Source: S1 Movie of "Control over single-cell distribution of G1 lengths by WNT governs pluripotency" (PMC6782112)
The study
The authors follow single human pluripotent stem cells by live imaging, measure how long each spends in the phases of the cell cycle, and ask whether this is related to what the population becomes when it differentiates.

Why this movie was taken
It is part of the basic description of cells growing under self-renewing conditions. H9 human embryonic stem cells carry the lentiviral FUCCI reporter (mCherry-hCDT1 and mAG-hGeminin) and grow without feeders on Matrigel in mTeSR1 medium, with no differentiation cue. By the design of the reporter, red marks mid/late G1, green marks S/G2/M, and early G1 has no colour. Single panel, Olympus DSU confocal microscope, 37 °C, 5% CO2. The paper gives 10 min between images and 24–48 h of filming; 216 frames would be about 36 h if every image is kept. No clock or scale bar is visible in the first and last frames.

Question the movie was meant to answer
How long do individual cells stay in each colour state, and how do cells in the same population compare?

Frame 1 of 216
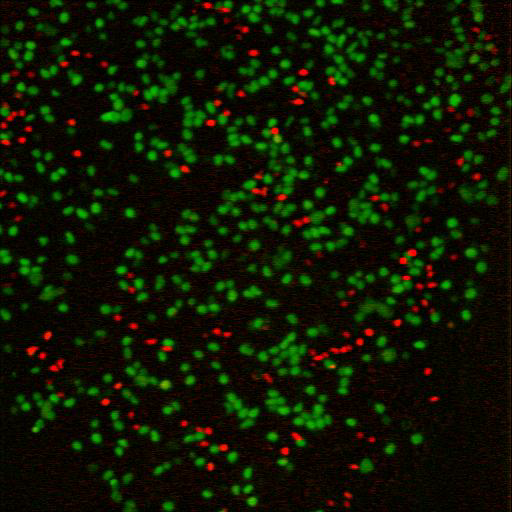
Human embryonic stem cells are growing here as an undifferentiated, asynchronous population, and each nucleus reports which ubiquitin ligase is active in it. In cycling cells generally, APC/C destroys geminin from late mitosis through G1, while SCF-Skp2 removes the CDT1 fragment once S phase begins. CDT1 reporter therefore builds up through G1 and geminin reporter through S/G2/M, and just after division a cell carries too little of either to be seen. The dark gaps could hold such early G1 cells or no cells at all.

Most visible nuclei carry geminin, and only a minority carry CDT1. In an asynchronous population, the share of cells in a phase roughly follows its length, so this fits the short G1 known in human pluripotent cells, although unlabelled cells go uncounted. CDT1 nuclei range from faint to bright, consistent with different times since G1 accumulation began, and many look smaller than geminin nuclei, as expected before DNA replication. Very few show both reporters, suggesting a brief G1/S overlap. Several CDT1 nuclei lie in pairs or short rows; these may be sisters or recent relatives, but one frame cannot show descent. Following individual cells will test whether these proportions reflect similar cycles or cells with unusually long G1.

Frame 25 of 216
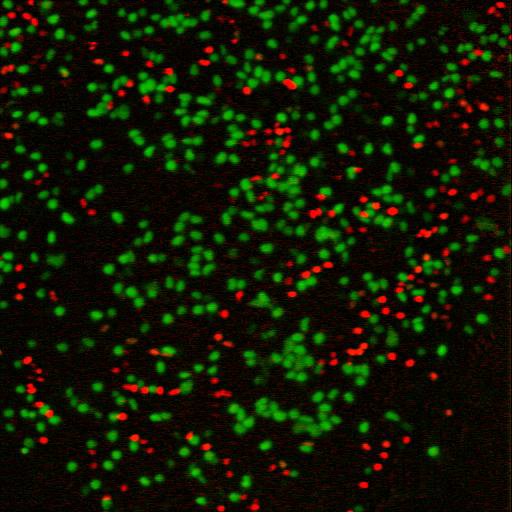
Over about 4 h, if every image is kept, more cells have entered CDT1-positive G1 than have left it, although geminin nuclei remain the majority. Some were probably early G1 cells: a row of barely visible nuclei becomes strongly CDT1-positive within roughly 2 h. Others probably came through mitosis. Several broad, diffuse geminin signals appear and vanish, as expected when the nuclear envelope breaks down and APC/C then destroys the reporter, but I cannot link each to its daughters.

Individual G1 lengths already look uneven. One bright nucleus gains geminin signal about halfway through and stays double-positive, suggesting S-phase entry with lingering CDT1 unless a neighbour overlaps it. My "brief" G1/S overlap may therefore be too short. Much of the original row stays CDT1-positive throughout, so those cells spend at least 4 h in this state. New CDT1 nuclei appear in local groups, probably partly related cells cycling together; shared local conditions could do the same.

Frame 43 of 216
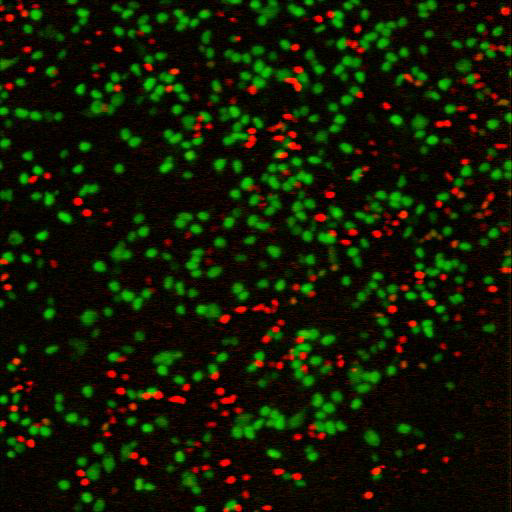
Cells are now crossing both ends of G1 in small local cohorts, though one after another within each. One compact cluster of CDT1-positive nuclei passes through the double-positive state from one end to the other: the outermost nucleus is already mostly geminin when its innermost neighbour has only begun to gain it, and the cluster ends dim and almost purely geminin-positive. APC/C has probably switched off, letting geminin build up, while SCF-Skp2 removes the remaining CDT1. The whole passage takes about 1.5 h, so the overlap is not as brief as I first suggested. A nearby row makes the same transition at about the same time, yet a bright group elsewhere remains CDT1-positive for the whole 3 h, so G1 exit is not population-wide.

At the other boundary, two neighbouring cells near the middle divide about 40 min apart. One broad geminin patch fades as the compact nucleus beside it spreads; that second patch lasts about 40-50 min and then goes. Small, dim CDT1 nuclei appear in each place within about 10-20 min of the loss and strengthen into a row. They are very probably the daughters, so the unlabelled early G1 is short here. Shared ancestry could explain such local timing.

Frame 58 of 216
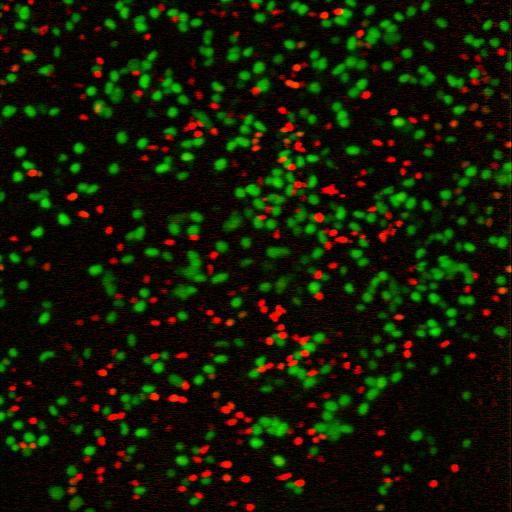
More cells reach the CDT1-positive part of G1 over these 2.5 h, particularly around the long-lived CDT1 rows, while geminin nuclei remain the majority. One entry can be followed quite closely: a broad geminin patch fades over about 50–80 min, probably because APC/C destroys the reporter as mitosis ends, and two CDT1 nuclei emerge beside it and brighten over the next hour. They could be daughters, and if so the unlabelled early G1 was again short, though I did not see the division itself.

G1 exit now separates neighbours. In one row, two nuclei at one end gain geminin and their CDT1 weakens, consistent with S-phase entry, while those at the other end stay strongly CDT1-positive throughout. Nearby cells therefore do not always leave G1 together, so my local synchrony is only partial; they may have entered at different times or differ in G1 length. A compact geminin cluster stays positive throughout, as expected if S/G2 lasts several hours.

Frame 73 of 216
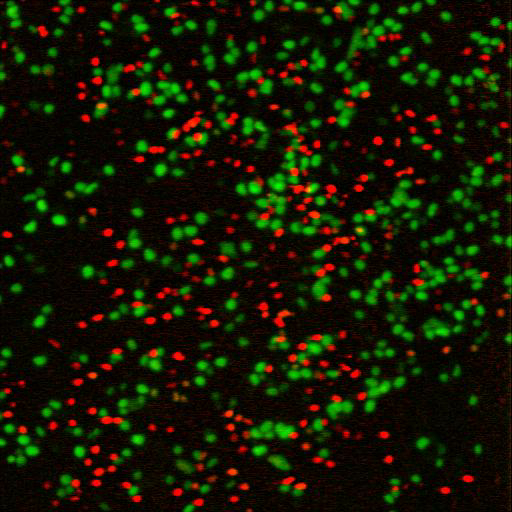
CDT1-positive G1 cells become slightly more common over these 2.5 h, so recent divisions probably still supply G1 a little faster than S-phase entry empties it, though the rise is slowing. Near the middle of the culture, three broad, diffuse geminin patches fade in turn, as expected when APC/C destroys the reporter at the end of mitosis. The first two are gone within about 20 and 50 min, and each is followed 10-20 min later by two small, dim CDT1 nuclei in the same place, which then strengthen. Each pair is very probably one mother's daughters, so the unlabelled early G1 is brief. The third cell spreads later and loses its signal near the end.

G1 exit remains staggered. One short row, already losing CDT1 at the start, gains geminin and ends as weak geminin nuclei, consistent with S-phase entry. A compact cluster nearby and four well-separated nuclei in the sparse zone keep CDT1 throughout. Those isolated cells can be followed individually, so at least 2.5 h in CDT1-positive G1 is firm for them. Without their entry times, however, the contrast could reflect staggered starts as much as different G1 lengths.

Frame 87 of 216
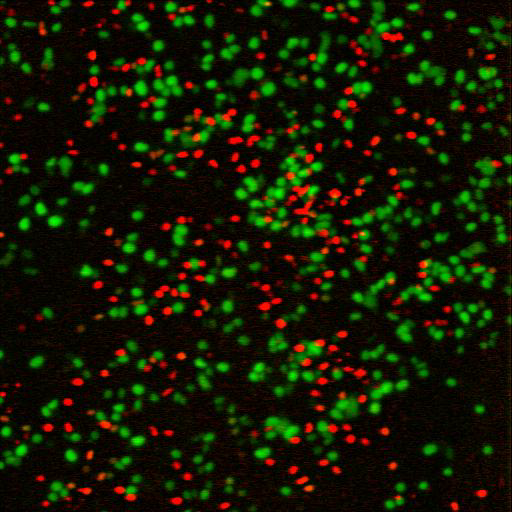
Entry into and exit from G1 now look closer to balance over these 2.3 h, with both fluxes running side by side. Mitosis is clearest near the middle: two compact geminin nuclei each spread into a broad, dimmer patch, probably as nuclear envelope breakdown releases the reporter into the rounded cell. Each patch persists at least 40 min, then vanishes within about 20 min, as expected when APC/C destroys geminin at mitotic exit. Small, dim CDT1 nuclei lie where one vanished and may be its daughters. One nucleus is enough to make such a patch.

G1 exit continues unevenly, now among cells whose birth I saw. In the row left by the two staggered divisions described at frame 43, two nuclei turn double-positive and then weakly geminin-positive by about frames 79-85, roughly 7.5 h after CDT1 first appeared there, while another stays strongly CDT1-positive. Close relatives or neighbours born within about 40 min can thus leave G1 apart. Dim double-positive nuclei also replace brighter CDT1 nuclei toward the lower left. The four isolated cells are still CDT1-positive, extending their minimum to nearly 5 h. At least one now shows a hint of geminin, so S-phase entry may be near.

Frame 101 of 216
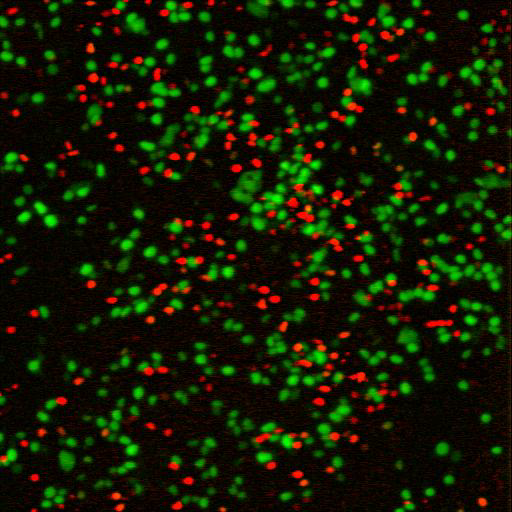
G1 exit can now be followed in separate cells. Of the four isolated CDT1-positive cells, two have lost most CDT1 and become dimly double-positive, consistent with SCF-Skp2 clearing it as S phase starts. A third stays CDT1-positive, now at least 7 h, and the fourth is at the field edge. They all still lack known entry times, so the difference may be start time rather than G1 length. Elsewhere, a row of three CDT1 nuclei brightens within about 1.5 h, so those cells are still accumulating the reporter in G1.

Beside the central dense colony, two compact geminin nuclei enter mitosis one after the other. The first spreads at about frame 95 and the second about 40 min later, and together they form one broad patch with darker holes, where chromosomes or gaps probably exclude the released reporter. Such a patch can therefore hold more than one mitotic cell. Just below the colony, another geminin nucleus spreads, stays broad for about 40 min and then loses its signal within 10-20 min, leaving faint CDT1 nuclei in its place. The geminin nucleus beside it stays compact, so contact alone does not synchronise mitosis.

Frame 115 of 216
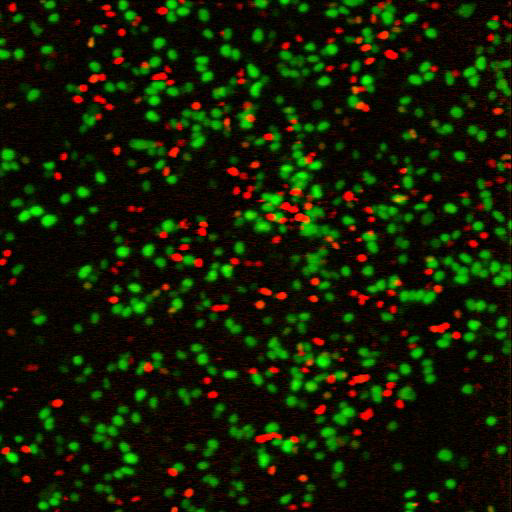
The two cells beside the central colony finish mitosis and enter G1 in this interval, the clearest passage so far. The first loses its geminin by about frame 105 and the second about 20 min later, after roughly 90 and 70 min in the broad state, as expected when APC/C destroys the reporter at mitotic exit. CDT1 nuclei are detectable in each place within about 10 min of the loss, and four small ones occupy the site by frame 107, distinct from the two bright ones already above it. They strengthen over the following hour. Two divisions account for four daughters, and their unlabelled early G1 lasted no more than about 10-20 min. Smaller patches farther right also give way to dim CDT1 nuclei.

S-phase entry now outruns this supply, and the CDT1-positive share of visible nuclei falls from about 40% to 34%. Three scattered cells in the sparse left zone go from strongly CDT1-positive to dim and double-positive over about 2 h, while two of the isolated cells I followed earlier now carry essentially geminin alone. The last of the row born around frames 31-36 also turns double-positive near frame 112, about 12.5 h after CDT1 appeared and some 5 h after its neighbours left. A tight CDT1 row on the right stays bright throughout, so G1 exit remains cell-specific.

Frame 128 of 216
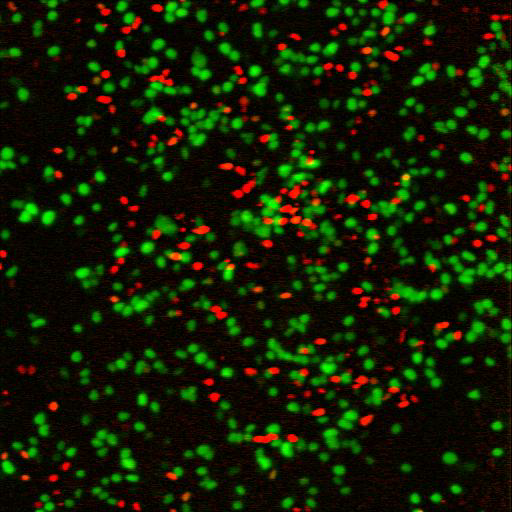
Newly divided cells now give G1 times with known starts. The young cluster beside the central colony brightens and stays CDT1-positive throughout, so its cells have spent roughly 3 h or more in this state since CDT1 first became visible. Just above, one of the older bright nuclei takes a different course: it loses CDT1 over about 1.5 h, passes through a dim double-positive state and is replaced by weak geminin, consistent with S-phase entry. Its neighbour remains strongly CDT1-positive.

Mitosis keeps supplying G1. A well-separated diffuse geminin patch near the upper right edge disappears, and two dim CDT1 nuclei lie there by the end, probably one cell's two daughters, though I did not see the division. At the lower right, another patch gives way to several small CDT1 nuclei. Left of the colony, two compact geminin nuclei spread into broad, dimmer patches, one about 40 min or more ago and the other within the last 20 min or so. These cells are probably entering mitosis separately.

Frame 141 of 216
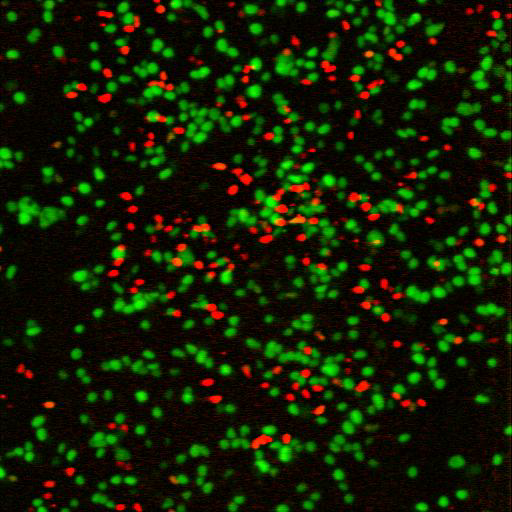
Individual cells are passing both G1 boundaries in the same 2 h or so, and mothers can now be matched to daughters. Left of the colony, the two patches I took for mitotic cells lose their geminin separately, one within about 40 min and the other about 20 min later, and in each case two small CDT1 nuclei appear in the same place within 10-20 min. A third nucleus there is followed from start to end: compact at first, diffuse within 20 min, and broad for about 70 min. It then resolves into two separate dim spots carrying traces of both reporters, which 10 min later are two CDT1 nuclei, almost certainly sisters. The nuclear envelope has probably broken down, with APC/C destroying geminin about an hour later, and here CDT1 is already visible as the last geminin goes.

Two separate CDT1 nuclei toward the left edge become dim and double-positive, consistent with S-phase entry. In an adjacent pair above the colony, one cell does the same while its partner stays strongly CDT1-positive. The young cluster beside the colony remains CDT1-positive, now nearly 6 h since it appeared, still only a minimum for its G1.

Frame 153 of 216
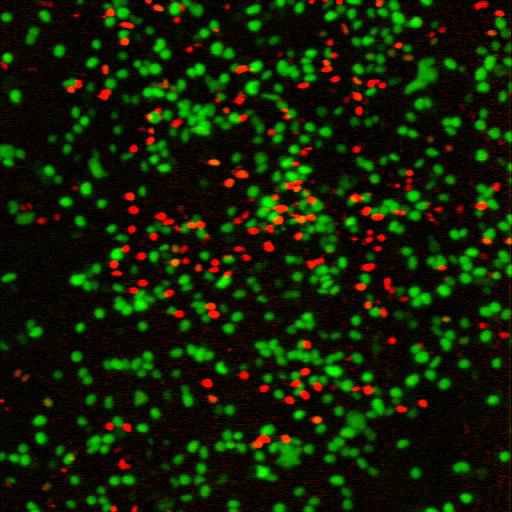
Cells finish mitosis in staggered local groups while others enter it, keeping G1 supplied. At the left edge, the broad geminin patch facing the culture goes first, by about frame 146, and three small CDT1 nuclei stand in and beside its place 10 min later, so it may have held more than one mother. A neighbouring cell loses its geminin 20-30 min after that and two dimmer CDT1 nuclei take its place within about 10 min. The last large geminin-positive cell between these groups spreads only at the end. These are very probably successive sets of daughters after a very short unlabelled early G1. Beside the central colony, one geminin nucleus spreads among compact neighbours into a mottled patch that lasts about 70 min and then clears. Two CDT1 nuclei appear where it was while the neighbours are still compact, so this was one cell dividing. In the last 20-40 min, compact nuclei at the upper right and lower centre spread into broad patches, probably as nuclear envelopes break down.

S-phase entry continues. At the lower left, two adjacent CDT1 nuclei dim together and become weakly double-positive. They may be sisters, but the earlier adjacent pair that split shows proximity does not fix G1 exit. Left of the colony, a small group keeps CDT1 but gains a little geminin, so its G1 may be ending.

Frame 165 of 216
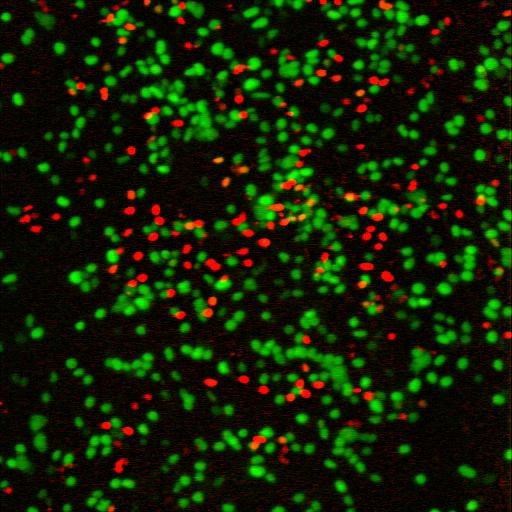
Several cells complete the step from mitosis to CDT1-positive G1 in these 2 h. At the upper right, the broad geminin patch resolves into at least two cells. The lower one splits into two dim spots with traces of both reporters at about frame 158, the upper one loses geminin 10 min later, and several CDT1 nuclei are there by frames 159-160, as expected when APC/C finishes destroying geminin just as CDT1 begins to build up. The lower-centre patch, broad for about 100 min in all, likewise gives way to small CDT1 nuclei within about 10-20 min. At the left edge a further cell divides in the first 10-20 min and adds two daughters. With the pair above them these make a group of four, beside the slightly older nuclei from the culture-facing patch, and all of them brighten. New broad patches beside and below the central colony suggest that more cells have entered mitosis.

S-phase entry proceeds at different speeds. The three CDT1 nuclei left of the colony gain geminin while CDT1 weakens, but remain double-positive, so their overlap lasts at least 2 h. The adjacent lower-left pair, already double-positive, now shows only faint geminin, consistent with SCF-Skp2 clearing CDT1. Individual cells thus probably differ in how long G1/S takes, as well as when it begins.

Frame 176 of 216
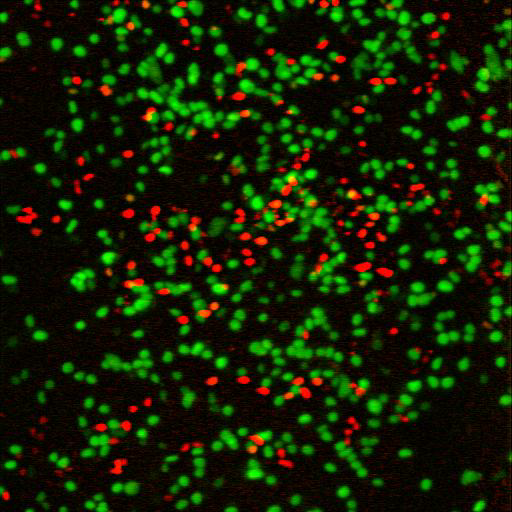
Cells at the end of their G1/S overlap now lose CDT1, while fresh divisions refill G1. Two of the double-positive cells left of the colony turn mostly weakly geminin-positive over about an hour, after at least 2 h of overlap, as SCF-Skp2 probably clears CDT1. One of them appears to belong to the young cluster born near frame 106, which would make its CDT1-positive time about 11 h. The third signal beside them still holds CDT1. This slow decline blurs the start of S phase for any one cell. Another isolated cell nearby dims the same way while the one just below stays strongly CDT1-positive.

Mitotic exit is abrupt by comparison. Above this sparse zone, a broad geminin patch persists at least 40 min, then disappears within about 20 min, and a small CDT1 nucleus soon shows close by. Patches at the lower left give way to faint CDT1 nuclei, probably daughters. New patches above and left of the colony suggest more cells entering mitosis. The left-edge daughters stay CDT1-positive, the oldest, from the culture-facing patch, now for nearly 5 h and the four beside them for nearly 4 h or more.

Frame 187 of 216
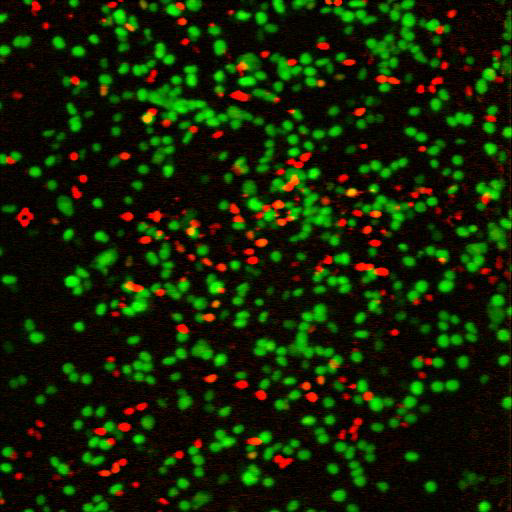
At the left edge, older G1 cells leave for S phase beside slightly younger ones that stay, and here I saw all of them born. Three nuclei from the first division site, CDT1-positive since about frame 147, now exit: the two lying together lose CDT1 at about frames 178-184 and become weak geminin nuclei, after roughly 5.5 h, while the third is fading and double-positive by the end, after about 6.5 h. The four daughters of the next two divisions, born only 20-80 min later, draw into a tight ring and remain strongly CDT1-positive after 6.2 h and 5.5 h. Above the central colony, an adjacent pair splits: one cell loses most CDT1 and becomes dim and double-positive while the other keeps more. Within the colony, another cell gains geminin but retains CDT1 for over an hour, supporting a slow, variable overlap.

Mitosis still supplies G1. Just below the colony, a diffuse geminin patch disappears within about 40 min, and two faint CDT1 nuclei lie near its site by the end, perhaps the daughters. Toward the left, two compact geminin nuclei spread into broader, dimmer patches, so these cells are probably entering mitosis.

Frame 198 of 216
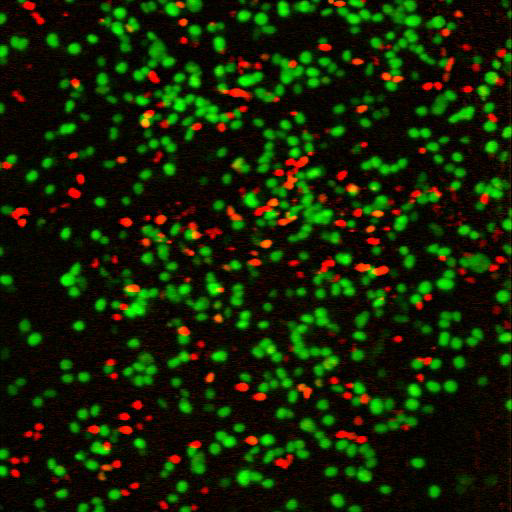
The two cells that were probably entering mitosis toward the left now leave it at different times. One loses its broad geminin signal within about 40 min, and two faint CDT1 nuclei lie near its site by the end. The other keeps its signal for at least 70 min, then resolves into two separate dim spots with traces of both reporters. About 10 min later these are two small CDT1 nuclei, almost certainly its daughters. APC/C is probably still clearing geminin as CDT1 builds up, so early G1 is not always colourless at this sampling.

S-phase entry continues left of the central colony, where two neighbouring CDT1 nuclei fade to weak double-positive over about an hour. At the left edge, the third of the first-born nuclei finishes losing CDT1, about 7.5 h after it appeared. The ring of four beside it closes into a compact cluster but stays strongly CDT1-positive, now about 8 h for its older pair and over 7 h for the younger. Because both groups have known births, this is a real difference in CDT1-positive G1 length and not just staggered starts, though so far a modest one. New broad patches at the upper right suggest further mitotic entry.

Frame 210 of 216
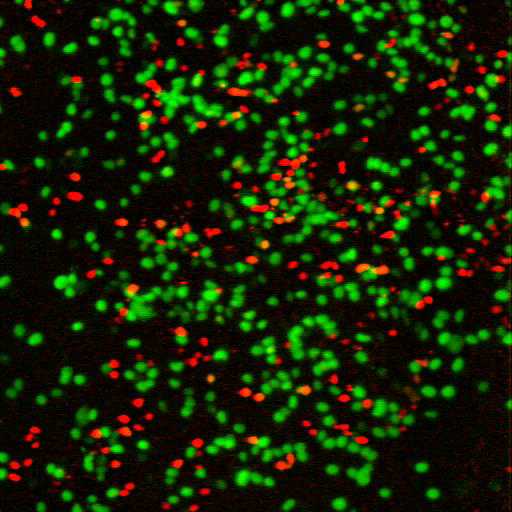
Several cells pass through mitosis from start to end here. Beside the CDT1 cluster of the central colony, a compact geminin signal spreads within about 20 min, stays broad for roughly 80 min, then disappears within about 20 min, as expected when APC/C destroys geminin, and small CDT1 nuclei show near its place by the end. At the lower right, two neighbouring geminin nuclei spread within about 10 min of each other, stay broad for 80-100 min, and lose their signal 10-20 min apart. The lower one already has CDT1 nuclei in its place, while the upper is just splitting into dim spots with traces of both reporters. This repeats the bridge from mitosis to G1 seen last time, now in adjacent cells. At the upper right, one broad patch gives way to faint CDT1 nuclei, probably daughters. CDT1-positive cells are becoming a little more common again.

G1/S passage stays gradual: just left of the colony, one CDT1 nucleus dims over about 2 h into a weak double-positive state. The left-edge ring remains largely CDT1-positive, now about 10 h for its older pair and over 9 h for the younger. One of its nuclei begins to gain geminin before a nearby geminin nucleus moves against it, so these long-G1 cells are probably starting to leave G1 separately, though overlap adds to the signal later.

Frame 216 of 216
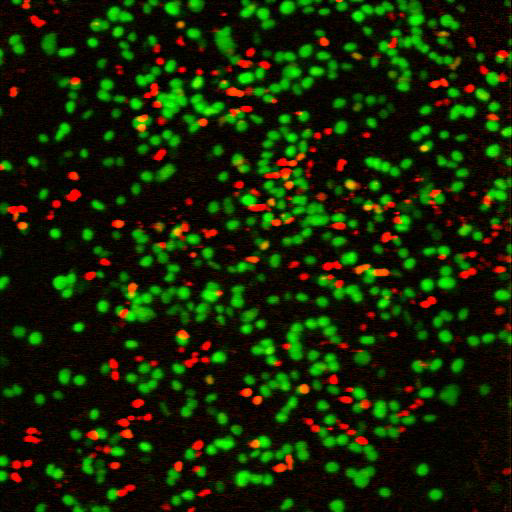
The culture ends still cycling asynchronously, with cells crossing each boundary within this last hour. Several compact geminin nuclei spread into broad, dimmer patches, at the top, left of the central colony and at the lower right. The one left of the colony elongates within 10-20 min, probably at nuclear envelope breakdown. At the lower right, the two neighbouring mitotic cells are replaced by about four distinct, brightening CDT1 nuclei, the number expected from two divisions, which favours a direct passage from mitosis to G1 over chance overlap.

Several scattered double-positive cells lose CDT1 while keeping weak geminin, consistent with SCF-Skp2 activity as S phase proceeds. The left-edge ring mostly keeps CDT1, now about 11 h for its older pair and over 10 h for the younger, although one nucleus shows both reporters. Its neighbours from the first division there had left after roughly 5.5-7.5 h. Cells sharing self-renewing conditions thus differ widely in CDT1-positive G1, whereas unlabelled early G1 was consistently short, about 10-20 min, where I could follow it. Filming stops before the ring's G1 ends, so its times remain minimum values.

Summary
Human embryonic stem cells cycle here without a differentiation cue, and two reporters follow their ubiquitin ligases. APC/C destroys geminin from late mitosis through G1; around S-phase entry, SCF-Skp2 removes the CDT1 fragment. Geminin nuclei are the majority throughout. The CDT1-positive share of visible nuclei climbs from about 21% at the start to 43% near 12 h (frame 73), falls to about 28% near 27 h (frame 161), and is back to about 33% at the end.

Throughout, nuclei spread into broad geminin patches, probably as mitotic nuclear envelopes break down. The patches usually last about 40-100 min and then clear within 10-20 min, and two small CDT1 nuclei usually follow in the same place within another 10-20 min. At the other boundary, CDT1 falls and geminin rises more gradually, typically over 1-2 h. Neighbours often divide close together but can leave G1 hours apart. The culture is still cycling asynchronously at about 36 h. Frames are 10 min apart, as the clocks on the enlarged excerpts of this same culture show.

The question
Largely answered for CDT1-positive G1. Unlabelled early G1 is about 10-20 min in most cells, and some show CDT1 while the last geminin is still fading (frames 137, 158, 196, 210). CDT1-positive time, including its dim beginning and end, has a median near 10 h in about 160 relatively isolated cells tracked automatically, with the middle half at 8-12 h. Individually checked cells run from about 6 h (one at the left edge, frames 32-66) to about 16 h (frames 18-115). These differences are not just staggered starts: in one cohort born within 40 min, two cells left after about 7.5 h and another after about 12.5 h (frames 31-112). At the left edge, the first-born cells left after roughly 5.5-7.5 h while neighbours born 20-80 min later kept CDT1 for over 10 h (147-216). Sisters can be closer: one pair both took about 7 h, another about 7 and 8 h (frames 4-76).

The geminin-positive phase could be followed from end to end in at least five cells and took about 20-24 h, giving whole cycles near 28-32 h; many other cells were still geminin-positive after 20 h or more when filming stopped, so this sample favours shorter phases. Crowding limits automatic tracking, and reporter thresholds do not mark the exact start of replication.

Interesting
1. Local cohorts. Neighbours often divide within tens of minutes of each other (31-36, 104-106, 146-154, 209-210), yet leave G1 separately. I am fairly sure of both, less sure why. Sister cells have similar cycle lengths in many cell types, and relatives are correlated in mouse embryonic stem cells too (PMC7018508), so inherited timing is plausible; local conditions could also contribute. Lineage tracking of sisters against equally close non-relatives, in mixed differently labelled clones, would separate these.

2. Slow, uneven G1/S overlap. CDT1 decline takes about 1-2 h in most cells, and some remain double-positive for 2 h or more (153-176). APC/C shut-off may precede CDT1 clearance by a variable delay. A different CDT1 fragment is lost within 30 min at the start of S phase (PMC11219882), so part of this slowness may belong to the present reporter instead of the G1/S switch. A PCNA reporter, that fragment or EdU pulses would show when replication starts; Skp2 inhibition would test clearance.

3. A population-wide swing. The CDT1 share rises, falls and begins to rise again over 36 h. With cycles near 30 h, a partly synchronised population, for example after plating or feeding, would produce such a wave; cells moving through the field could add to it. I am sure of the swing, but have low to moderate confidence in the cause. Automated counts in replicate cultures with shifted feeding times would test this.

